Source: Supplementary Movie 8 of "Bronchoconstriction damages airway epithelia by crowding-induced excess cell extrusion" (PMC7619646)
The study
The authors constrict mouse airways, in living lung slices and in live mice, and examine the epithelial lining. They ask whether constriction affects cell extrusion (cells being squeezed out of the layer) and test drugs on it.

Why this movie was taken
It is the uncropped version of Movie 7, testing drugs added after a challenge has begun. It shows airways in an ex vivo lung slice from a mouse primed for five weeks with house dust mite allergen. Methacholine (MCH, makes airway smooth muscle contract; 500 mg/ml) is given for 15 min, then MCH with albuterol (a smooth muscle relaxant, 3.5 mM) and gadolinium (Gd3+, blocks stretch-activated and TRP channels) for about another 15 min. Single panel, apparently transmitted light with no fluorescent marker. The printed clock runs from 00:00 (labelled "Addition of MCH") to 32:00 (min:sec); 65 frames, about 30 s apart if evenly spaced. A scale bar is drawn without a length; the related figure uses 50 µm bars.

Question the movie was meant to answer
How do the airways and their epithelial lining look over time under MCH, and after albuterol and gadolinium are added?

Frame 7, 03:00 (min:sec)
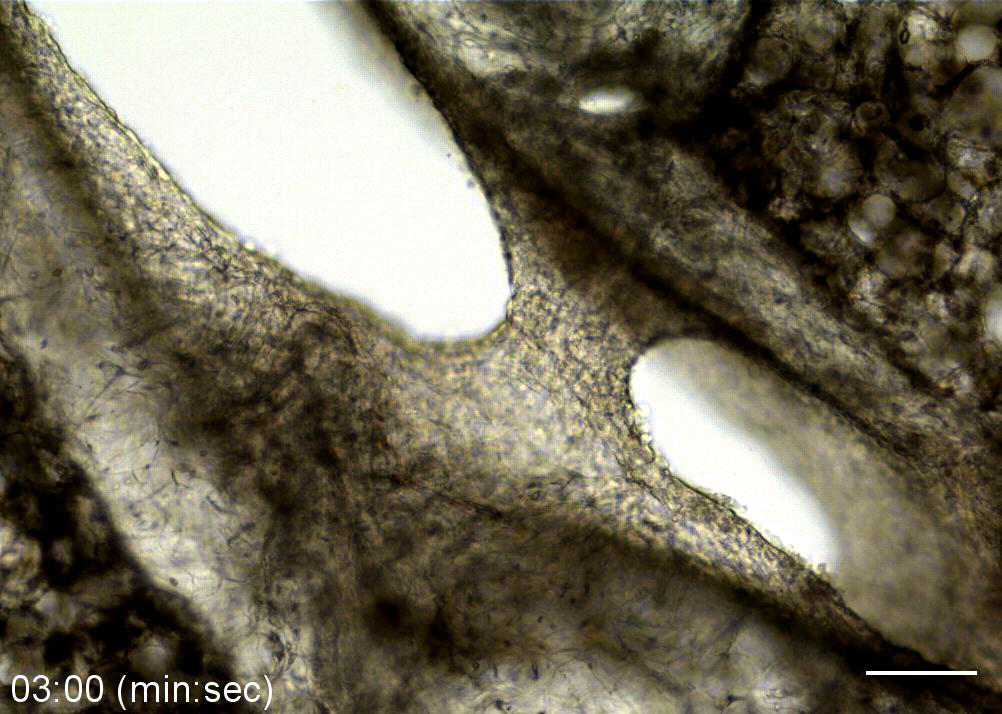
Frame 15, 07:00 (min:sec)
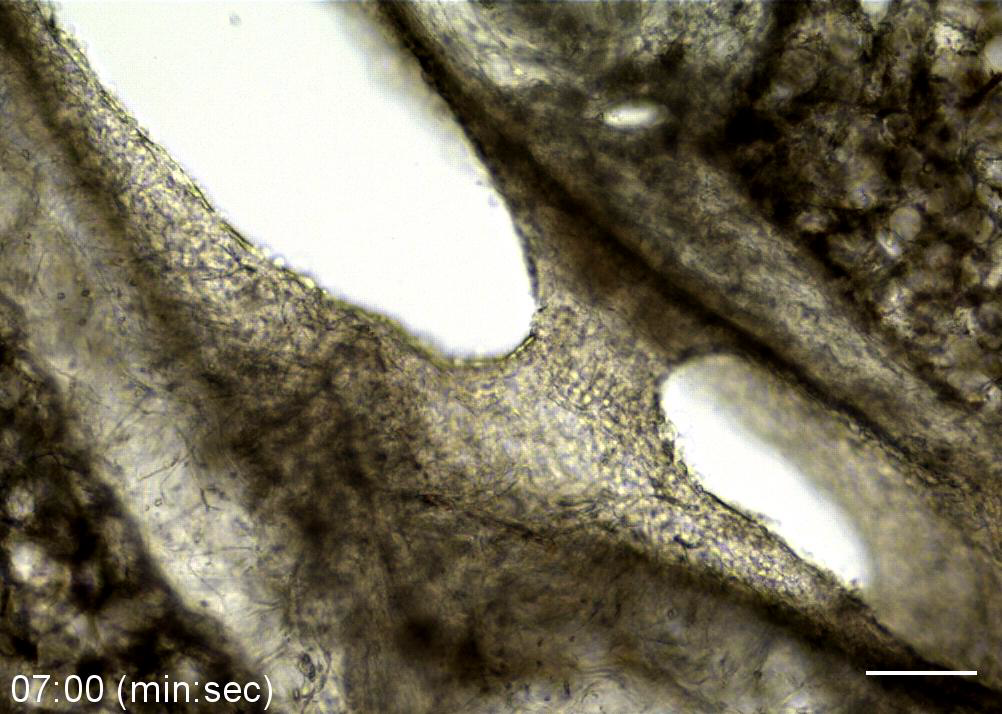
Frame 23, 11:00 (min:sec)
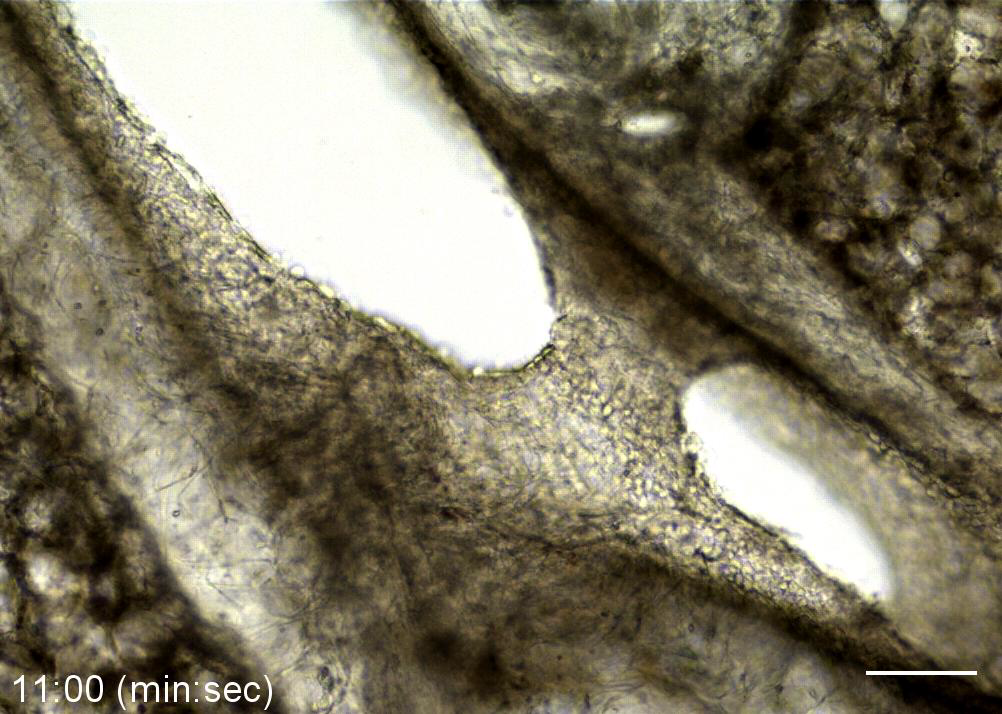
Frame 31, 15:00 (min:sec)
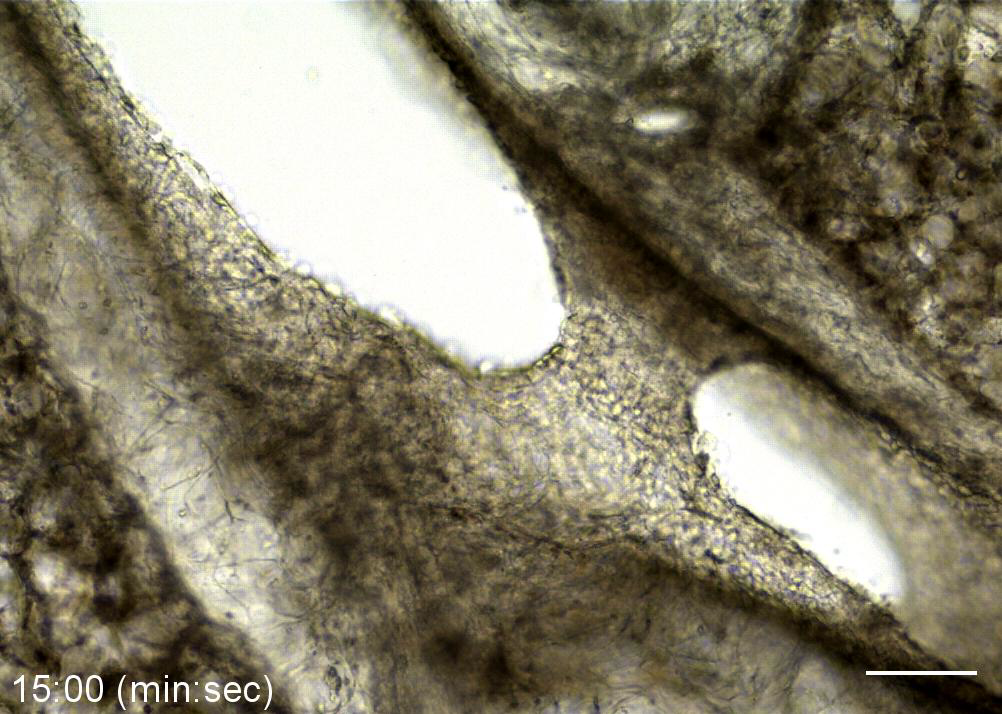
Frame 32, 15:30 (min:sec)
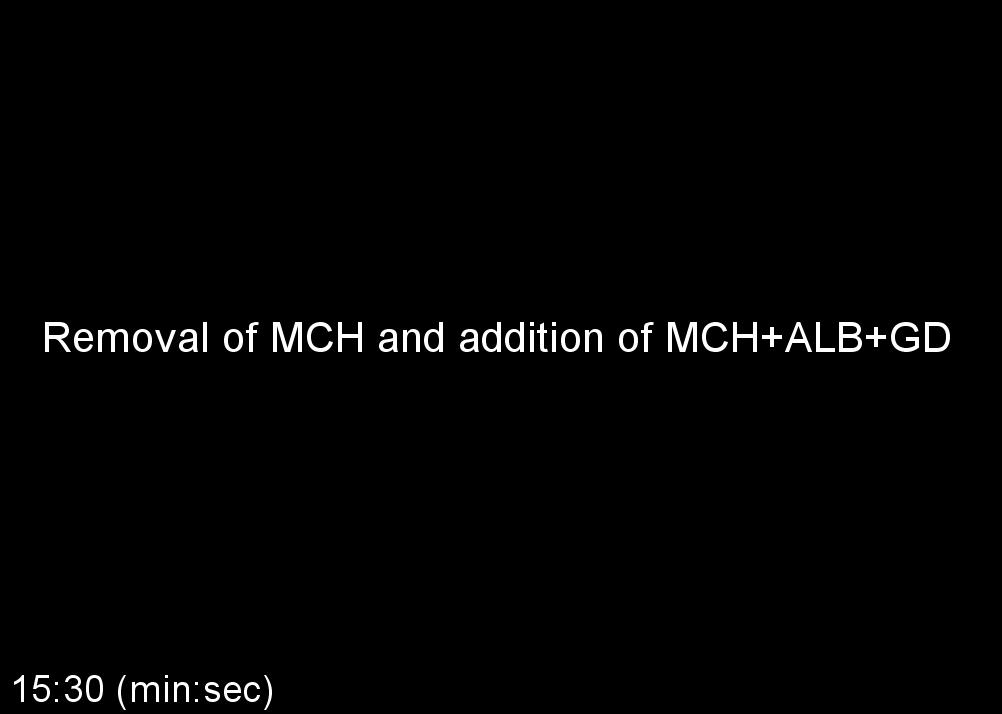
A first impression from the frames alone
The epithelium delaminates as a strip while the airway stays open. Frames: a thin strip bows into the lumen from about 05:00. It moves relative to the cells just below it and opens a slit of about 4.5 µm by 15:00 (if the bar is 50 µm), while the larger lumen keeps its width to within a few per cent. Knowledge: crowding by constriction is the expected cause of epithelial loss, and it should come with narrowing. Inference: damage may not need visible narrowing. Near-isometric muscle tension could shear the base of the layer, or fluid could collect beneath it. The unit of damage is a multicellular sheet still anchored at its ends, not single extruding cells. Injury from slicing, or a very high methacholine dose acting osmotically, could also do this.

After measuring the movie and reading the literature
Airway lining lifts without lasting visible narrowing
During the drug challenge a strip of airway lining peels away from the wall while the open space barely narrows, but the authors already mark this detachment in their cropped movie, and neither its cause nor its independence from muscle squeezing has been tested.

Two things cannot be tested here: what drives the lifting, and whether the airway contracted out of the plane. No vehicle, atropine, osmolarity-matched or depth-resolved movie exists.

What is seen is firm. On the left wall of the larger airway the lining starts flush. With the tissue beneath held still, the outer line moves into the lumen and a gap opens behind it, from 3-4 pixels at frame 9 to 9-11 by frame 31, reaching lumen brightness. The two lines part near 05:00; a convincing slit appears at 08:00-10:00. One of five lining sites opens. Against a pure lifting reading, the edge moves outward at a neighbouring position without a new slit. Size is 4-5 or 8-10 um because the bar's value is uncertain.

The lumen claim holds in this plane. Tissue on opposite walls comes 0.9-1.4% closer after frame 5 and ends slightly farther apart; lumen widths fall by at most 6-8% depending on threshold, and a synthetic 10% squeeze is detected. But the field was refocused before frame 5, and the smaller lumen is 8-9% smaller by frame 15, mostly by then. Early narrowing is not excluded.

Movie 6 shows the same process better: a sheet, flush at frame 7, domes away by frame 13 and stays anchored at both ends, all before albuterol. That makes two of five independent recordings. I saw no lifting in sampled frames of Movies 1, 4 and 5.

The paper already has the phenomenon. Movie 7, the source of Fig. 2H, marks this slit, and its legend calls it detachment. Fig. S2B shows a detached sheet. Fig. 2H itself could not be opened. I did not find a statement that lifting comes before the relaxant with little narrowing, nor any mention of osmolarity.

The cause is inference. The bath is about 2.5 molar by calculation, against 0.1 millimolar in a standard slice study. Hyperosmolar solutions shrink dispersed airway cells and relax airway muscle, though attached epithelium resists small increases. Unprimed tissue at the same dose did not lift, so the bath alone may not suffice. Muscle shear at near-constant length remains possible but unmeasured. I rate the observation confirmed, its novelty low, and 'no narrowing needed' an inference from one measured airway.

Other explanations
(1) Optical gap between two heights of an intact layer, about 6%. For: refocus at frames 3-5 and a yellow band before the slit. Against: gradual opening with no focus jump after frame 5, lumen-like colour, edge-on dome in Movie 6. No z-stack, so not excluded.
(2) Near-isometric muscle tension shearing the base, about 25% as main driver. For: nearly fixed width. Against: no force or strain data; nothing shows the muscle was active here.
(3) Contraction before frame 5, out of plane or lengthwise, so that crowding did occur, about 20% as main driver. For: oblique cut, lumen leaving the field, small lumen 8-9% smaller early. Against: little in-plane change after frame 5.
(4) Fluid collecting beneath the layer, about 15%. For: dome anchored at both ends in both movies. Against: no test of pressure or content.
(5) Slicing injury loosened by the bath, about 15%. For: the slit is at a cut edge. Against: flush at frame 1; also flush at first in Movie 6.
(6) Drift or registration error, under 3%: 1 of 5 tracked sites opens.
Driver rivals are not exclusive.

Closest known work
PMC7619646 (source, opened) is the nearest: same recording, same slit, already called detachment. Left as new: only that lifting here precedes the relaxant and accompanies little in-plane narrowing, in one airway measured with controls. PMC4989902 (opened, passages): mouse slices at 0.1 mM methacholine; compressive circumferential strain highest within 50 um of the lumen, uneven around the wall, lumen narrows; no lifting mentioned in the passages read. PMC3795350 (opened, passages): guinea-pig tracheal cells shrink in hyperosmolar solution, which also relaxes airway muscle; no sheet detachment in passages read; it says adherent epithelium resists low hyperosmolar concentrations, which counts against a simple osmotic reading at low dose. PMC7776576 (opened by keyword; only references returned). PMC12804887 and PMC5452755 (abstract openings only): compression signalling; wall folding.

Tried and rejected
Large-lumen area: rejected, cut by the frame and drifting. Small-lumen area: threshold-dependent across the refocus. Cell size by power spectrum to settle scale: 13 px in frames 31 and 43 but 27 px in frame 1, undecided. Movie 6 lumen area: 78,321 px at frame 1, peak 91,322 at frame 10, 86,997 at frame 31, so 5% below peak but 11% above frame 1; later values confused by sagging lining. Movie 1 area also rises (5,883 to 6,422) in a recording the authors call a mild response, so area by threshold is not a trusted constriction measure. The saddle control site was placed off the edge and its gap values are unusable. No movie with known strong narrowing could be opened (limit of five used); a synthetic squeeze replaced it. Reattachment with Gd3+: medium change moves and refocuses the field; not ruled on.

